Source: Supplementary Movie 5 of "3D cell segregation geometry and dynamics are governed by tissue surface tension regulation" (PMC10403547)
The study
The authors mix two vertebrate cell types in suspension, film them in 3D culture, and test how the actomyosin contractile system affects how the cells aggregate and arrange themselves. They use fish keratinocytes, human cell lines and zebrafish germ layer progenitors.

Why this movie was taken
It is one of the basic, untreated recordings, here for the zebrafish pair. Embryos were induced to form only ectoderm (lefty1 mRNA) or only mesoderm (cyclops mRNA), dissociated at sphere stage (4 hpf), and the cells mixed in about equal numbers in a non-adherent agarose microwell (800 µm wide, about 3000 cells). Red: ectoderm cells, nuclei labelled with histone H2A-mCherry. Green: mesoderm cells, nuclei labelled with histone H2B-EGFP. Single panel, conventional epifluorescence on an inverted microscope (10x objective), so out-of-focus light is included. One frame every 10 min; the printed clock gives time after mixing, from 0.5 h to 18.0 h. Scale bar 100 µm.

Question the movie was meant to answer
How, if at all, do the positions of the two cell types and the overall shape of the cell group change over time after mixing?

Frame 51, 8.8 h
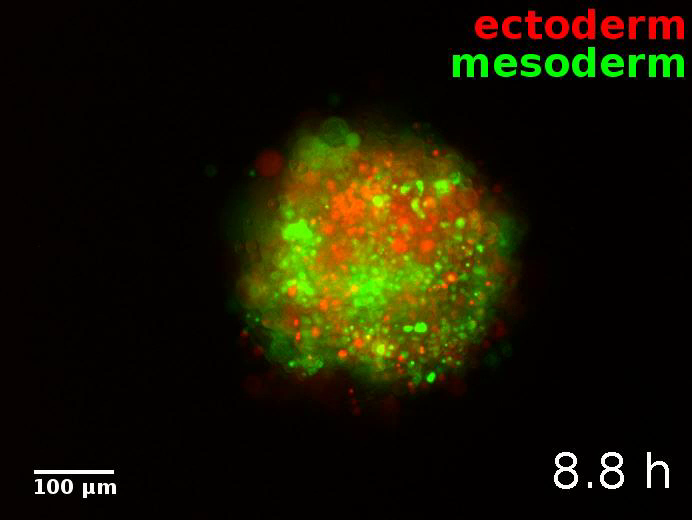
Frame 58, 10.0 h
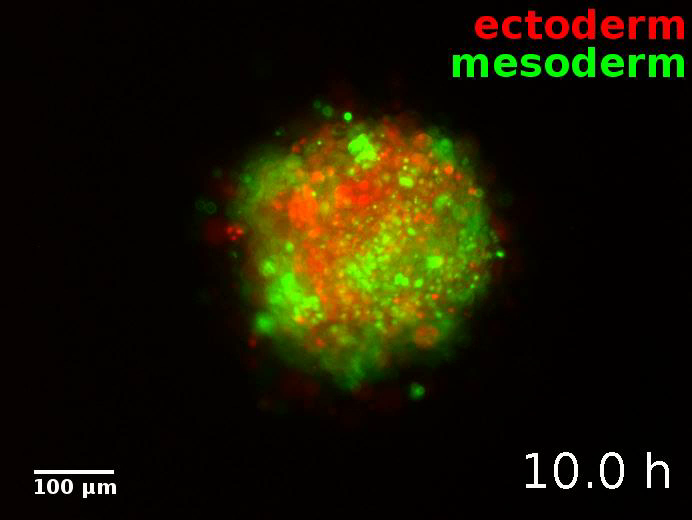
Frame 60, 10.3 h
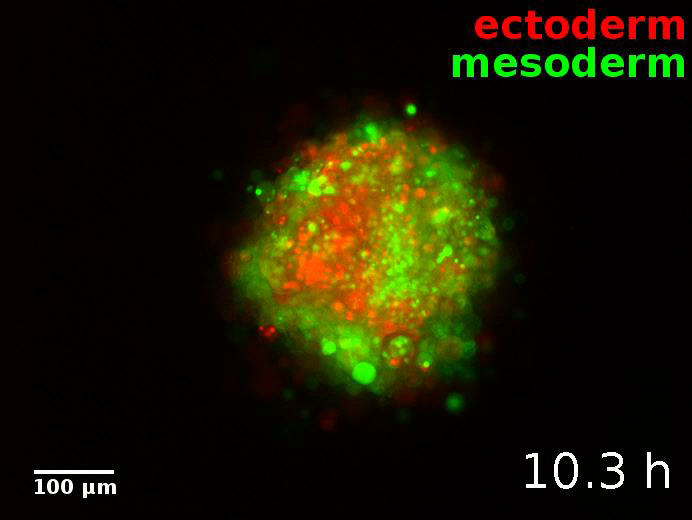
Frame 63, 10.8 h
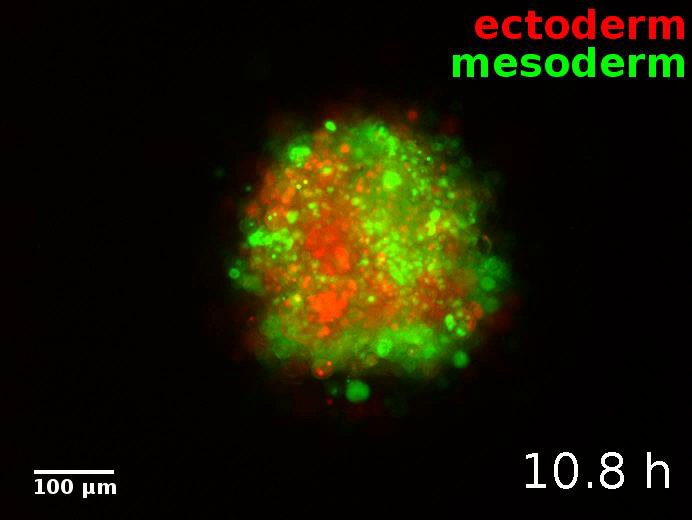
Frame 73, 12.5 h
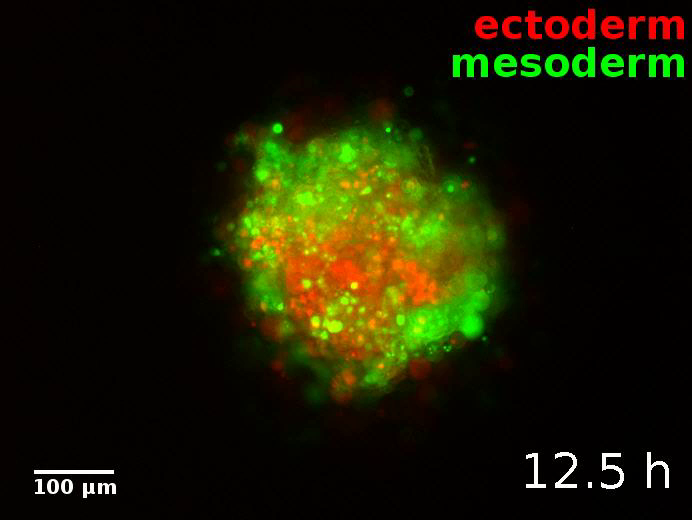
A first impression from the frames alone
Mesoderm first spreads along or over ectoderm, then withdraws into lobes: a possible wetting-to-dewetting switch. Seen: from about 8.0 to 11.5 h a broad mesoderm field crosses the middle of the view beside and partly over ectoderm, and at 13.0-13.5 h a thin mesoderm band lines one flank. By 14.0 h that band has become a dense clump and ectoderm fills the middle; by 15-16 h mesoderm sits in separate lobes with ectoderm exposed between them. Established: a more cohesive population is expected to become progressively enveloped by a less cohesive one. Inference: a reversal would mean that the balance of cohesion between the tissues changes during culture, for example as the cells differentiate or the injected lefty1 and cyclops mRNAs decay. A fixed difference in adhesion or tension would not readily explain it. The main alternative is that rolling between 12 and 14 h exposed a different face.

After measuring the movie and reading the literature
Mesoderm beads into lobes; no proven wetting reversal
In this one fish cell clump the mesoderm is never seen to wrap the ectoderm and then let go: most of the apparent switch coincides with the clump rolling over, although after it settles the mesoderm on the visible face draws up into separate bulges.

The question is whether mesoderm first spreads over ectoderm and then pulls back, as a liquid film might bead up, which would mean that the tension balance changes during culture. The deciding test, coverage over the whole 3D surface, cannot be made from this one-face widefield view, and tracking meant to exclude slow rolling failed.

The described pictures exist in this one clump. A broad mesoderm field lies beside ectoderm at 8-11.5 h, and mesoderm lobes flank an ectoderm centre by 15-16 h. But mesoderm is not seen to surround ectoderm earlier. The mesoderm-rich share of the outline is 0.67-0.69 at 8.7-12.2 h and 0.75-0.78 at 14.5-16.8 h, while mesoderm moves outward. Ordinary sorting gives this. In Movie 4 the same measure goes from 0.36 to 1.00 as one type envelops the other. Against this reading, raw channel ratios show a late fall from about 0.75 to 0.6, though drift of 0.1 also occurs in Movie 3.

Much of the apparent rearrangement coincides with tumbling. Optical flow is 2-4 pixels per frame before frame 53, mostly 7-29 during frames 53-68, and high in bouts at 71-73 and 75-82. The supposed collapse at 13-14 h lies in the last bouts.

Something remains. After frame 82 the mass is nearly still, yet green over the core falls from 93 to 59 with core red at 172, and one mesoderm arc divides into two lobes. After about 9-10 h the projected area grows and the outline becomes less round. Of two other untreated zebrafish recordings, Movie 13 un-rounds and grows a bulge but shows no net late loss of green over its core; Movie 8's control neither un-rounds nor loses its mesoderm rim. Spread-then-withdraw therefore repeats in 0 of 2.

The simplest account is incomplete engulfment: mesoderm patches that cover part of the ectoderm round up where they sit. Cause is inferred; no tension was measured. Fading of mRNA-encoded labels and per-frame display scaling limit intensity comparisons.

The paper shows the lobed end state in Fig 2c and plots a fall in mesoderm cluster size after about 8 h in Fig 3e, n=8, which the text I read calls a plateau. Supplementary Figs 1c and 5a were read as captions only. Krens et al. show that zebrafish mesoderm envelops ectoderm only while tensions differ; Tse et al. report a timed reversal in mouse stem cells. What is left as new is late beading in one clump. A timed wetting loss remains possible, at about one in ten.

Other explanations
1. True wetting-to-dewetting switch from a changing tension balance. For: late lobing in a nearly still view; late fall in raw-channel coverage; Fig 3e mean mesoderm cluster size falls after about 8 h, n=8; Movie 13 grows a bulge after about 11 h and its solidity falls 0.965 to 0.854, later recovering to about 0.91. Against: no full-coverage stage; no fall in normalised coverage between 8 and 16.8 h; rims in Movies 8 and 13 end as high as they were. Tension never measured. About 10%.

2. Rolling alone exposed another face. For: timing of flow bouts. Against: changes after frame 82 with little motion, but slow out-of-plane roll is untested. About 15% as the whole explanation; likely cause of most of the 9-14 h appearance.

3. Label or display change. Reporters are injected mRNA and can fade (inference); display is probably rescaled. For: mean green falls 102 to 73 from frame 73 to 101. Against: in the still window core green falls 37%, green outside only about 7%. Under 5% alone; it could contribute to the Fig 3e decline.

4. Active mesoderm shape change, or swelling and shedding in older culture. For: area regrowth of about 26-29% in Movies 5 and 13, 15% in Movie 8 control, with debris. No test; overlaps with the best explanation.

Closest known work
PMC10403547 (opened, source): same aggregates; end lobes in Fig 2c, mesoderm size decline in Fig 3e; no time reversal claimed in what I read.

PMC5450835 (opened, passages; Krens 2017), the nearest for these tissues: zebrafish mesoderm envelops ectoderm over about 5 h in 300 mOsm medium, and not at 250 mOsm or below, where the tension difference vanishes. Medium, not time, changes coverage, and no reversal within one aggregate is described there.

PMC7788919 (opened, opening section; Tse 2021), the nearest for the claim: mouse ES aggregates first sort with less adhesive cells outside, then reverse as they mature. Differs in cells, in cadherin deletion, and in full inversion rather than withdrawal to lobes.

PMC5537356 (abstract only): Xenopus ectoderm-mesoderm separation by high heterotypic tension; no time switch in the abstract.

Left as new: only the late splitting of mesoderm into bulges after compaction, in one clump with one partial parallel.

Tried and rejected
Landmark tracking to separate rolling from flow failed. Rigid matching at 1 h lag did not discriminate. Raw green/red rim share gave a late decline that is absent in channel-normalised coverage until the last frame; it is reported as evidence against, but it depends on scaling. Movie 13 angular coverage was undefined in many frames, so its rim fraction was used. Movie 8 core measures were noisy (0.19-0.36), so only its rim was used. Counts of green domains fluctuated between 1 and 5 with no clear trend. Non-zebrafish movies are weak shape controls: Movie 3 also loses some circularity late (0.83 to 0.76) and Movie 4 ends at 0.71, close to Movie 5's 0.65.

